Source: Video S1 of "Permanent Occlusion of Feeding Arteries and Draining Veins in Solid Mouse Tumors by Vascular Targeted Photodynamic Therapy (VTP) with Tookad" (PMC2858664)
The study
The authors graft MADB106 rat mammary carcinoma cells under the skin of the earlobe of female CD1 nude mice. They inject the photosensitizer Tookad intravenously, illuminate the ear with 763 nm laser light so that reactive oxygen species form inside the vessels, and follow blood vessels and flow live in the anaesthetised animal.

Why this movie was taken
It is the dynamic light scattering imaging part of the study, which maps perfusion without a fluorescent label. The ear is lit by a separate 670 nm laser and maps are calculated from temporal contrast; lighter colours mean higher perfusion. One view of the whole earlobe; a white ellipse labelled "Tumor" marks the tumour in the opening frame. Both tumour and surrounding healthy tissue are illuminated. The printed clock runs from -120 to 202 s: untreated from -120 to -60 s, light alone from -60 to 0 s, Tookad injected at 0 s. No scale bar.

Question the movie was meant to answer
Does perfusion in the tumour and in the surrounding ear vessels change during light alone and after Tookad is injected, and if so where and when?

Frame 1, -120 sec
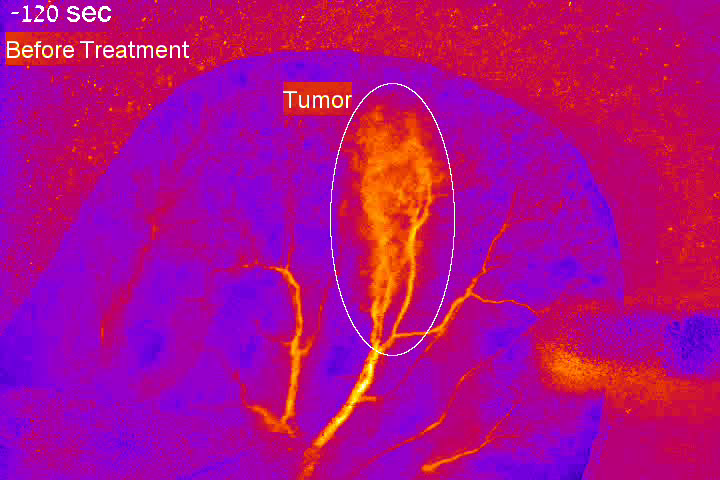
The earlobe is a thin sheet of skin and cartilage supplied from its base by branching arteries and drained by veins running back alongside them. In it grows a rat mammary carcinoma, which the nude mouse tolerates because it lacks T cells. The contrast comes from moving red cells scattering laser light, so the map reports flow, not vessel walls, and cannot by itself tell artery from vein.

Before treatment, the tumour is the most richly perfused tissue in the ear. One large trunk from the ear base, carrying the strongest signal, joins at least two vessels running into the tumour, where flow spreads into a diffuse, patchy bed. That fits a dense tumour network with vessels too fine to resolve, probably fed by angiogenesis. The healthy skin has discrete trees with low signal between them, as expected of sparse, slow capillary flow. One normal branch meets the tumour trunk near the fork, so tumour and healthy skin probably share supply or drainage.

The experiment asks whether light alone alters this flow, and whether light plus circulating Tookad, which generates reactive oxygen species inside vessels, stops it, and whether tumour and normal vessels differ in sensitivity.

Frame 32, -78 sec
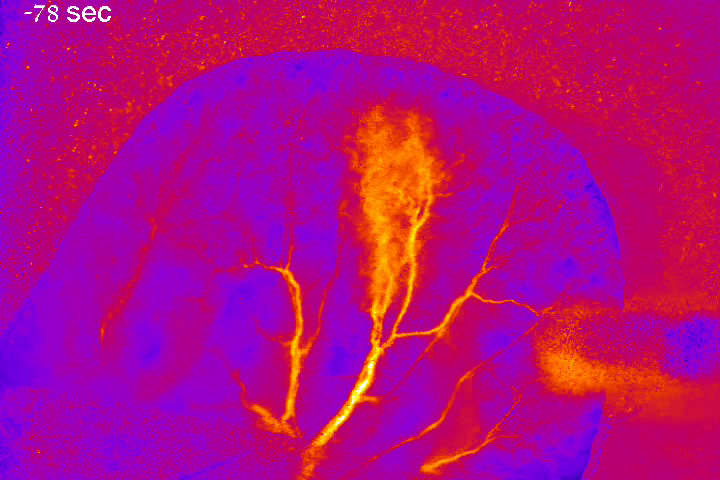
Blood flow through the ear is holding steady, as expected before either light or drug has been given. Over these 42 s the trunk from the ear base, the vessels it joins in the tumour and the diffuse tumour bed all stay perfused in the same layout, with no branch dropping out or newly opening.

By the end, the healthy trees and the fine twigs at the tumour's edge stand out slightly more. The rise is small and shared by tumour and normal skin, so it does not point to a local tumour response. It could be a slight ear-wide change in vessel tone or cardiac output under anaesthesia, or just a sharper map from less tissue motion.

The strong patch at the ear margin waxes and wanes but extends beyond the ear, so it is probably an object touching it and not ear perfusion.

This baseline matters: a later loss of flow confined to particular vessels would exceed the drift seen here.

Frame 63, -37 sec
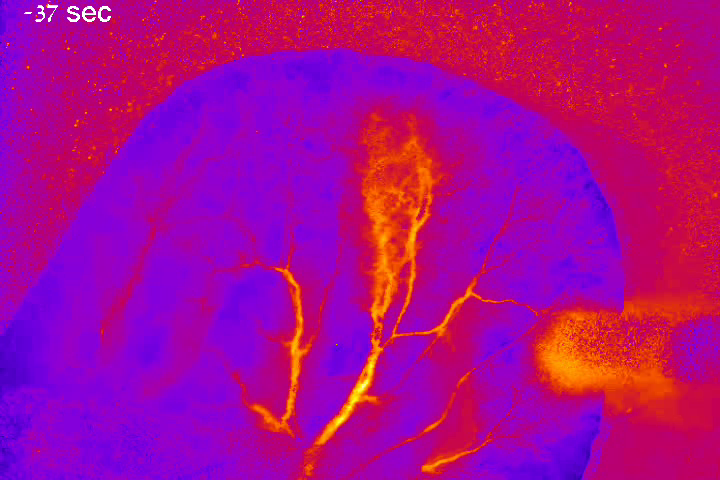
Light alone leaves the ear's blood flow nearly unchanged at first: for about 14 s after it comes on at -60 s, tumour and healthy vessels stay as they were. Then, between about -46 and -37 s, signal drops across the ear. The tumour bed loses most, about 14% at its far end, and a mesh of finer tumour vessels now stands out from the fading haze, so part of the bed is resolvable after all.

The fall is not confined to weak, diffuse flow or to the tumour. The tumour's main branches and the outer normal branch, which is joined to the tumour trunk, dim by a similar fraction, and the skin and trunk dim less, while the central healthy stem barely changes. No branch stops.

Without Tookad in the blood, photosensitized damage is not expected. A brief dip in blood pressure or arteriolar tone under anaesthesia could slow flow in many vessels at once, most where driving pressure is low. Less tissue motion could also lower the diffuse signal and sharpen the map. The delay makes a direct light effect less obvious but does not exclude one; whether the signal recovers will help decide.

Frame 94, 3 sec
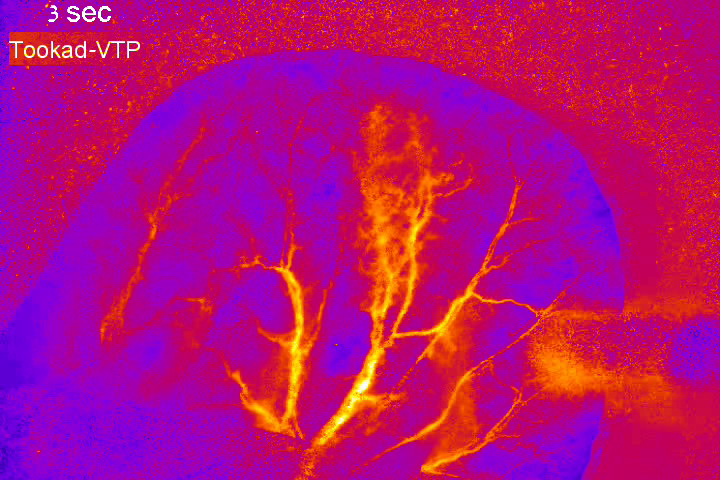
Blood flow first dips a little further, then picks up again while the light stays on, but the tumour bed recovers least. The fall bottoms out at about -34 to -31 s. From about -30 s, well before Tookad, the healthy trees strengthen and thin side branches become traceable. By the time of injection the central stem, the far-side vessel and the cross-link that joins the normal branch to the tumour trunk read about a fifth above their pre-light level on the map. The trunk and main tumour branches regain their earlier level and their short side twigs stand out, yet the far and middle parts of the tumour bed stay roughly 10% below it, patchy and with the mesh distinct.

The shared rebound suggests recovering blood pressure or arteriolar dilation, perhaps helped by mild laser warming. The lagging bed would fit vascular steal, in which normal arterioles dilate but immature tumour vessels cannot, as described in some tumours given a vasodilator (PMC4273999). Here that is a guess. Vessels that look wider may simply carry faster flow, since the map shows motion, not walls.

At 3 s after injection no branch has lost flow. Raised healthy flow and a slightly reduced tumour bed are the reference for what follows.

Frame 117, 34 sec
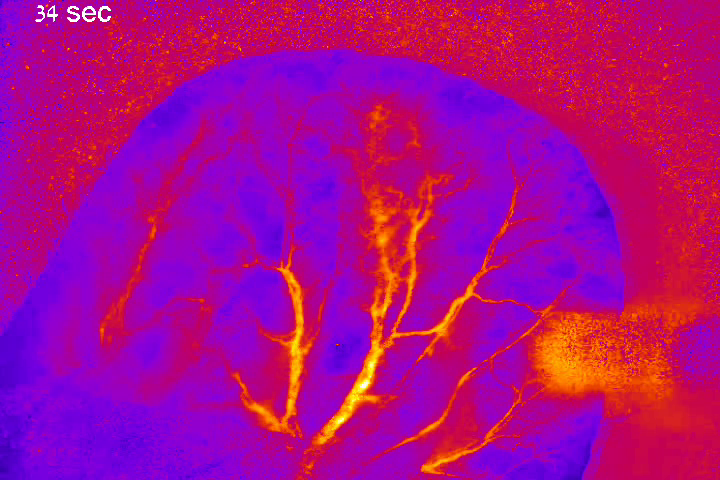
Within half a minute of Tookad injection, blood flow slides gently through the whole ear, and the tumour's finest vessels begin to break up. The decline starts at about 5-9 s and is gradual. By 34 s the tumour bed has lost about 11-14% and its far end is reduced to broken fragments, while the two main branches still carry continuous flow and the trunk has lost only about 5%.

Healthy tissue declines almost as much: the skin, central stem and cross-link lose about 10-15%, side twigs weaken by about a fifth and low-flow patches appear near the ear margin, yet the main trees stay continuous. At this stage the tumour is not clearly singled out, although the finest vessels, farthest from the supply, probably have the least pressure to spare.

The timing fits drug-generated oxygen radicals triggering constriction or early red-cell and platelet plugging, but flow maps cannot show which. Part of the fall could be the earlier rise under light wearing off, or a systemic pressure drop after injection, and the bed is only just reaching the low of the dip under light alone. That dip partly reversed; persistence or spread into the feeders would favour a treatment effect.

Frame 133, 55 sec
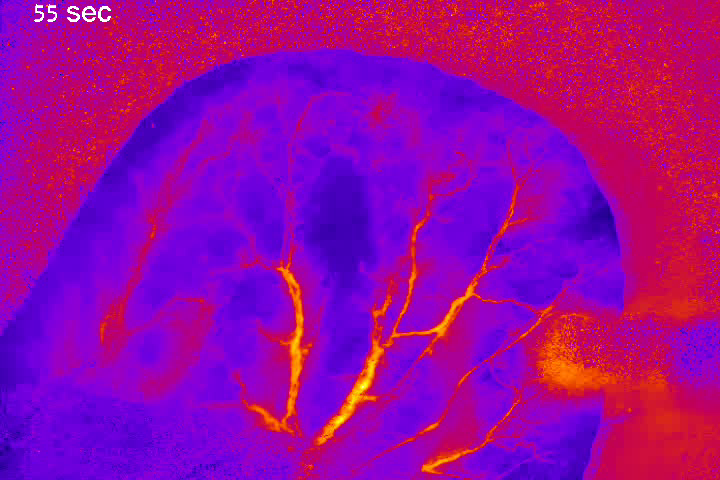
The tumour is now losing its circulation. Flow fails in its fine network by about 41-45 s, and one of its two main branches is then silenced from its far end back to a stub near the fork by 55 s. The other branch still carries blood but narrows on the map and loses its end twigs. A low-flow oval also opens beside the collapsed bed from 45 s, deepening until about 51 s.

The trunk, its connected normal branch and the main healthy trees keep flowing, although healthy twigs and capillary haze weaken further. This selectivity, and the loss of a large tumour branch, exceed the dip under light alone and weaken a purely systemic pressure drop as the explanation. Radical-triggered constriction or red-cell and platelet plugging in the bed probably raises outflow resistance, stalling the vessel connected to it. In other work, VTP causes both constriction and thrombosis; here, lost signal means near-stasis, not proven clotting.

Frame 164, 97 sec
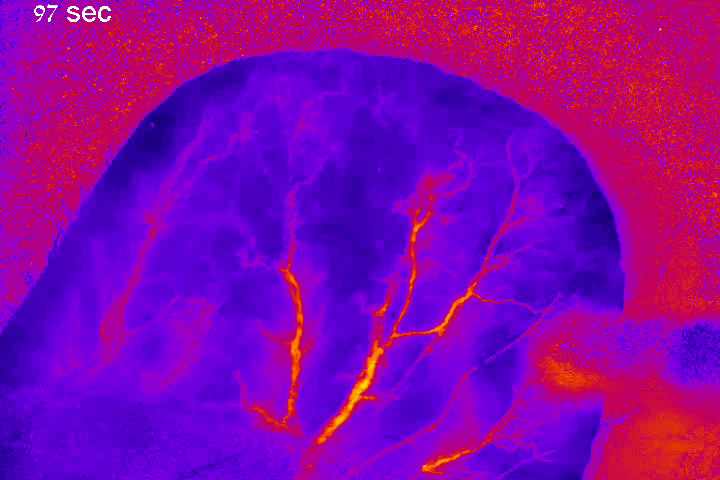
Flow failure now spreads beyond the tumour into the healthy ear, so the selectivity of the last note was only partial. A thin healthy vessel running toward the ear margin goes first: its middle stretch fades from about 56 s, is broken into dashes by about 70 s, and is a faint, interrupted line by 97 s. The normal branch joined to the tumour trunk weakens outward of its bend later, mostly from about 75 to 88 s, while its base and cross-link to the trunk still flow. The remaining trees thin, and the skin between them dims until the low-flow oval merges with its surroundings.

The silenced tumour branch does not refill beyond its stub, unlike the vessels that recovered under light alone. Yet the surviving branch and its end tuft hold their signal while their neighbours fall, so the tuft stands out more, perhaps because blood is redirected into it.

Tookad circulates in every illuminated vessel, so radical-driven constriction or plugging would plausibly slow normal vessels too, only later. Falling systemic pressure could add to the general dimming but would not explain such uneven losses.

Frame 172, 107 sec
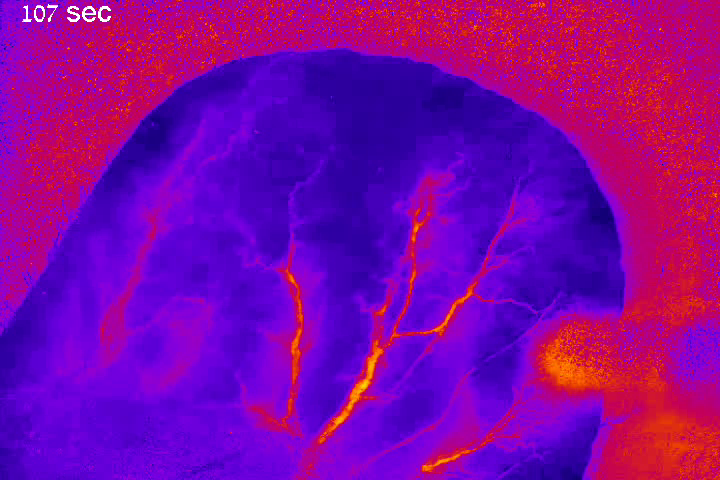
Flow now fails at the far ends of the healthy vessels, so the low-flow zone spreads from the tumour's surroundings to the outer rim of the ear. The fine vessels and haze near the ear tip fade from about 101 s and merge into one continuous low-flow area by 106-107 s. The central healthy tree loses its end loop by about 103 s, leaving a thin, uneven line beyond its still-flowing stem, and the normal branch joined to the tumour trunk loses its end fork.

The surviving tumour branch keeps its flow and end tuft, but the curled twig beyond the tuft has nearly gone, so any redirected flow does not save the smallest vessels. The silenced branch stays a stub.

This retreat from tips toward stems suggests that constriction or plugging is stopping fine vessels where driving pressure is lowest. A fall in systemic pressure could also hit the rim first, and the map cannot separate these causes.

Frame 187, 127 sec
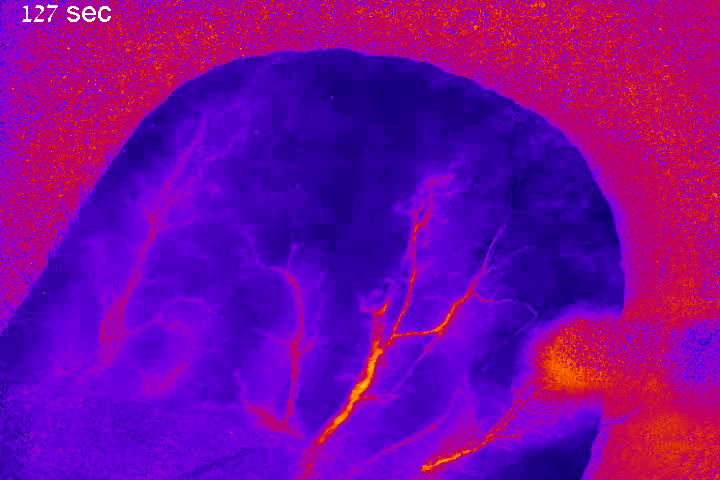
Flow loss now reaches the larger healthy vessels. The central tree's thin outer line shortens until only a short spur remains, then from about 121-123 s its once-strong stem weakens along its whole length, though it stays traceable. That is slowing of an entire vessel, not just tip loss, as expected if constriction or blocked outlets throttle the unbranched stem.

The normal branch joined to the tumour trunk keeps retreating from its tip, mostly after 117 s. Its lost course shows as a line with even less signal than the surrounding skin, possibly a column of stalled blood.

The surviving tumour branch holds, even gaining slightly, until about 123 s, then weakens with its end tuft by 127 s, so it is not spared. Small curled twigs persist or sharpen at the silenced branch's stub, without refilling it.

The trunk still carries strong flow, but it and the far-side vessel also slip from about 122-124 s. So many vessels turning down within about 3 s suggests a shared upstream change, such as falling pressure or constriction of a supplying artery. The unequal losses, from a few percent in the trunk to about a quarter in the central stem, still point to local resistance as well.

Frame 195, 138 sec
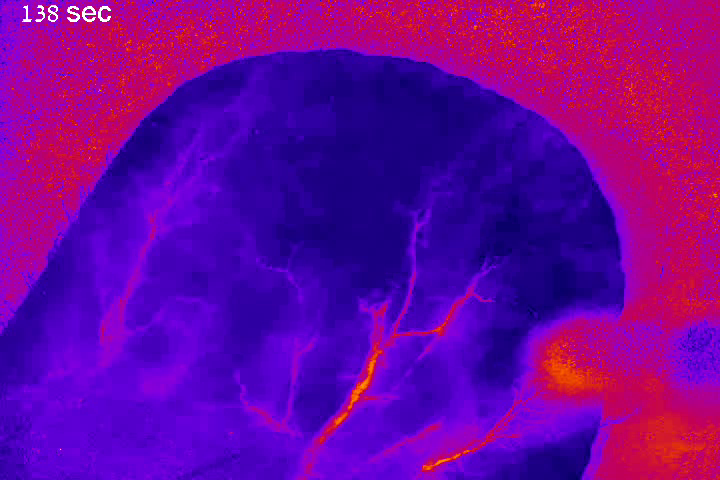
The last main tumour branch is now failing, leaving the tumour almost without detectable flow. Its end tuft breaks up between about 129 and 134 s, and the branch weakens along its whole length, so by 138 s only a thin, faint line runs to a remnant of the tuft. As in the central healthy tree, the far end loses most and the vessel connected to it slows as well.

That healthy tree also declines, its outer stem reduced to a trace by about 138 s while its base keeps some flow. The normal branch joined to the tumour trunk loses its outer tip, and its side twig shortens to a stub by 137 s.

The trunk remains the strongest vessel here, but it and its cross-link each lose about a seventh of their signal, and the far-side vessel thins. The downturn is therefore ear-wide, so lower pressure or a constricted supply probably contributes. The much deeper losses in the tumour branch and the outer stem still need local constriction or plugging, which nothing here separates. The cross-link with the base of the normal branch outlasts the tumour branch, so it is probably the main route keeping the trunk moving.

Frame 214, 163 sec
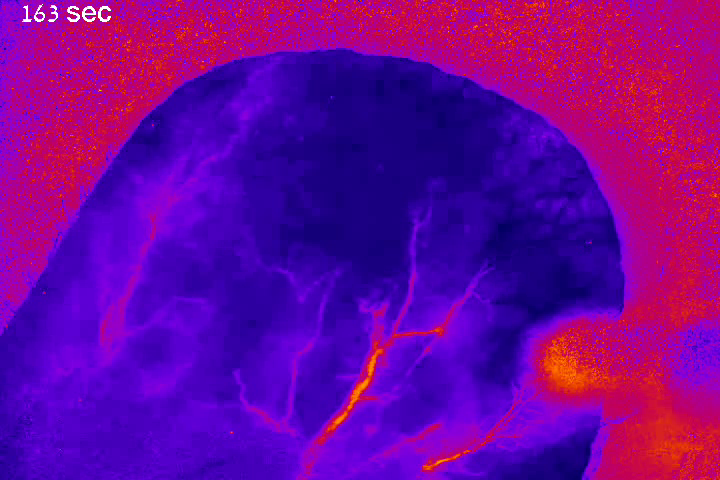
The ear's circulation stops collapsing uniformly: some vessels regain a little flow while others keep failing. The central healthy stem stays almost silent, but a thin companion vessel that leaves its still-flowing base, and had faded within the first minute after Tookad, becomes traceable from about 147-151 s and strengthens, linked to the silent stem's far end by an oblique twig. Blood arriving at the base is probably diverted into this neighbour because the stem is closed; easing constriction in the companion could also contribute. The far-side vessel's outer haze strengthens as well.

The normal branch joined to the tumour trunk briefly shows a finer end fork at about 151-155 s, then weakens both before and beyond its bend, and its side twig almost vanishes by 163 s. The cross-link and trunk recover slightly.

The tumour gains no bed: its last branch remains a faint line with a two-pronged remnant, so failure is deep but not complete.

Mottled patches rise near the ear rim from about 151 s without traceable feeding vessels. They could be patchy capillary flow returning, but slight tissue motion could also raise this signal.

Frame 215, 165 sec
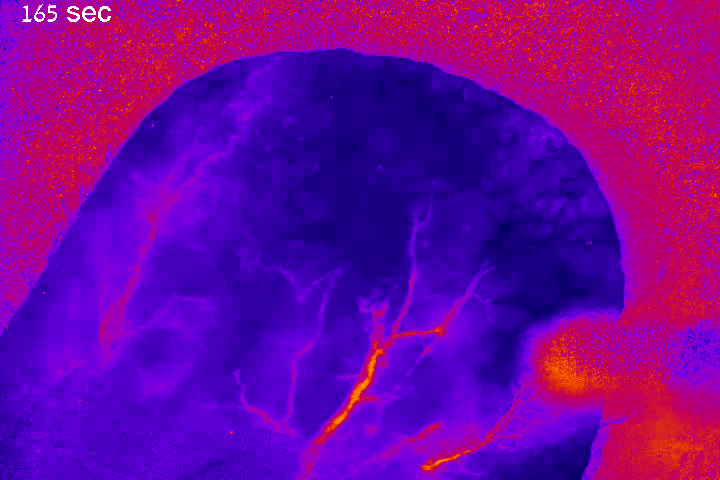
The ear's circulation holds its reduced state over these 2 s, with no vessel clearly closing or reopening. The trunk and its cross-link to the normal branch still carry strong flow, the last tumour branch remains a faint line ending in its two-pronged remnant, and the silenced branch stays a stub, so the tumour bed gains nothing.

The weak return of flow in the healthy ear also persists: the companion vessel beside the nearly silent central stem is still traceable, with its oblique twig, and the far-side vessel stays continuous into its hazy outer fork. Slight differences in that haze are no larger than frame-to-frame flicker. The mottled patches near the rim keep their pattern, which makes a single brief twitch a less likely cause, though continuing small tissue motion remains possible. Vessel resistance is probably changing little over this short interval, which is too brief to tell a lasting plateau from a pause.

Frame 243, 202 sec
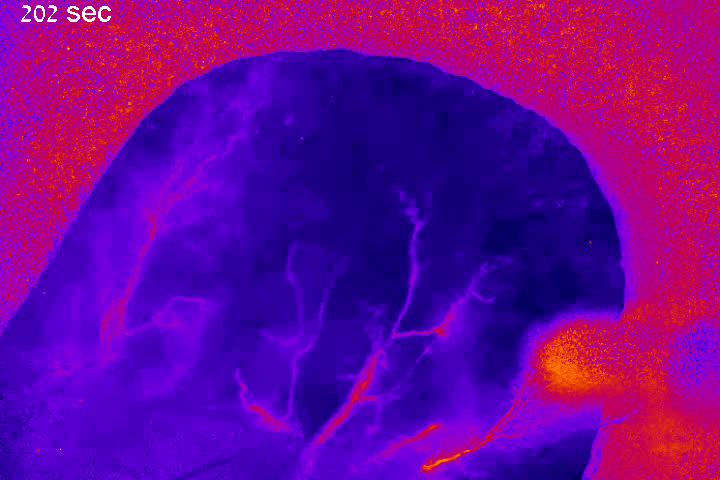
The last tumour branch first closes further, then regains flow, so its failure is not yet irreversible. It loses its two-pronged end by about 177 s and shortens to its inner half by 183 s. From about 193 s flow returns along its outer half, reaching a small end tuft by about 199 s. The normal branch joined to the trunk loses its outer fork and curled twig and regains them at about 197-199 s. The central healthy stem, silent since about 138 s, is faintly traceable again from about 190 s, joined by a loop to its companion vessel, which has weakened. Easing constriction or shifting loose plugs of red cells and platelets would explain this better than firm clot throughout; in a sister recording of this study, labelled platelet and leukocyte clumps spread along the tumour's feeding artery at 185-207 s.

The trunk meanwhile loses about a third of its signal between about 178 and 199 s, the silenced branch's stub fades, and the diffuse tumour bed stays empty. The far-side vessel barely changes, so falling systemic pressure alone does not explain the trunk's loss. Flow is probably being rerouted as local resistances change, although the map cannot show its direction.

The mottled rim patches have largely faded, so they were not lasting reperfusion. The movie ends too early to show whether the reopened vessels stay open.

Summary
The earlobe's branching vessels supply both healthy skin and a tumour whose dense fine network begins as the best-perfused tissue (-120 s). Under light alone, flow dips across the ear (about -46 to -31 s), then rebounds: healthy vessels exceed their earlier level, while the tumour bed stays roughly 10% below it.

After Tookad, flow slides gently through tumour and healthy ear alike from about 5-9 s. The tumour then separates from the rest: its fine network fails at about 41-45 s and one main branch is silenced by 55 s. Healthy flow fails unevenly: a vessel toward the margin breaks up at 56-70 s, the joined normal branch weakens at 75-88 s, the rim empties by 107 s, and the central stem declines at 121-138 s, during an ear-wide downturn. The last tumour branch is barely flowing by 138 s. A companion of the central stem (from about 147 s) and the last tumour branch (from about 193 s) regain weak flow, but the bed stays empty and the trunk weakens.

Radicals made inside illuminated vessels probably trigger constriction, cell plugging or both. Fine vessels, with the least driving pressure, would stall first, and larger vessels lose flow as their outlets close or their supply narrows.

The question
Yes, perfusion changes, and the movie shows where and when. Light alone causes a transient dip and then a rise in healthy vessels, with incomplete recovery of the tumour bed but no branch lost (-60 to 3 s). After Tookad, an early ear-wide decline becomes tumour-selective at about 41-55 s. It spreads to healthy vessels from about 56 s and leaves both tissues poorly perfused at 138 s. At 202 s a basal vessel near the margin and the far-side vessel are best preserved, and the trunk still flows at under half its signal at injection.

The cause is only partly answered: one ear, no drug-without-light control, no blood pressure record, and flow maps that cannot separate constriction from clotting. A sister recording of this study shows labelled platelet and leukocyte clumps forming at the tumour's feeding artery from about 17 s, and its authors report arterial constriction at about 34-60 s. That brackets the tumour's shutdown here, so both processes are plausible.

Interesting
1. The last tumour branch, the connected normal branch and the central stem lose flow and partly regain it near the end (about 190-202 s), while the trunk weakens by about a third. Some closure may be reversible, or flow may be rerouted. The recovery is visible, but its cause is uncertain. Longer recording with labelled platelets and red cells, plus a vasodilator, would test this.

2. The far-side vessel, faint at baseline, and a basal vessel near the margin persist to 202 s while the stronger central stem nearly fails. They could be veins, have better collateral supply, or receive less light. Their persistence is clear; the reason is a guess. Mapping light dose and identifying arteries and veins would help.

3. Flow often retreats from tips toward stems, but many vessels also turn down together at about 122-126 s. Closure may start in terminal vessels, with a later upstream fall in pressure or supply added. I am moderately confident of the first, since fine vessels also drop below detection sooner. Imaging wall diameter and red-cell speed together, with a blood pressure trace, would distinguish these.

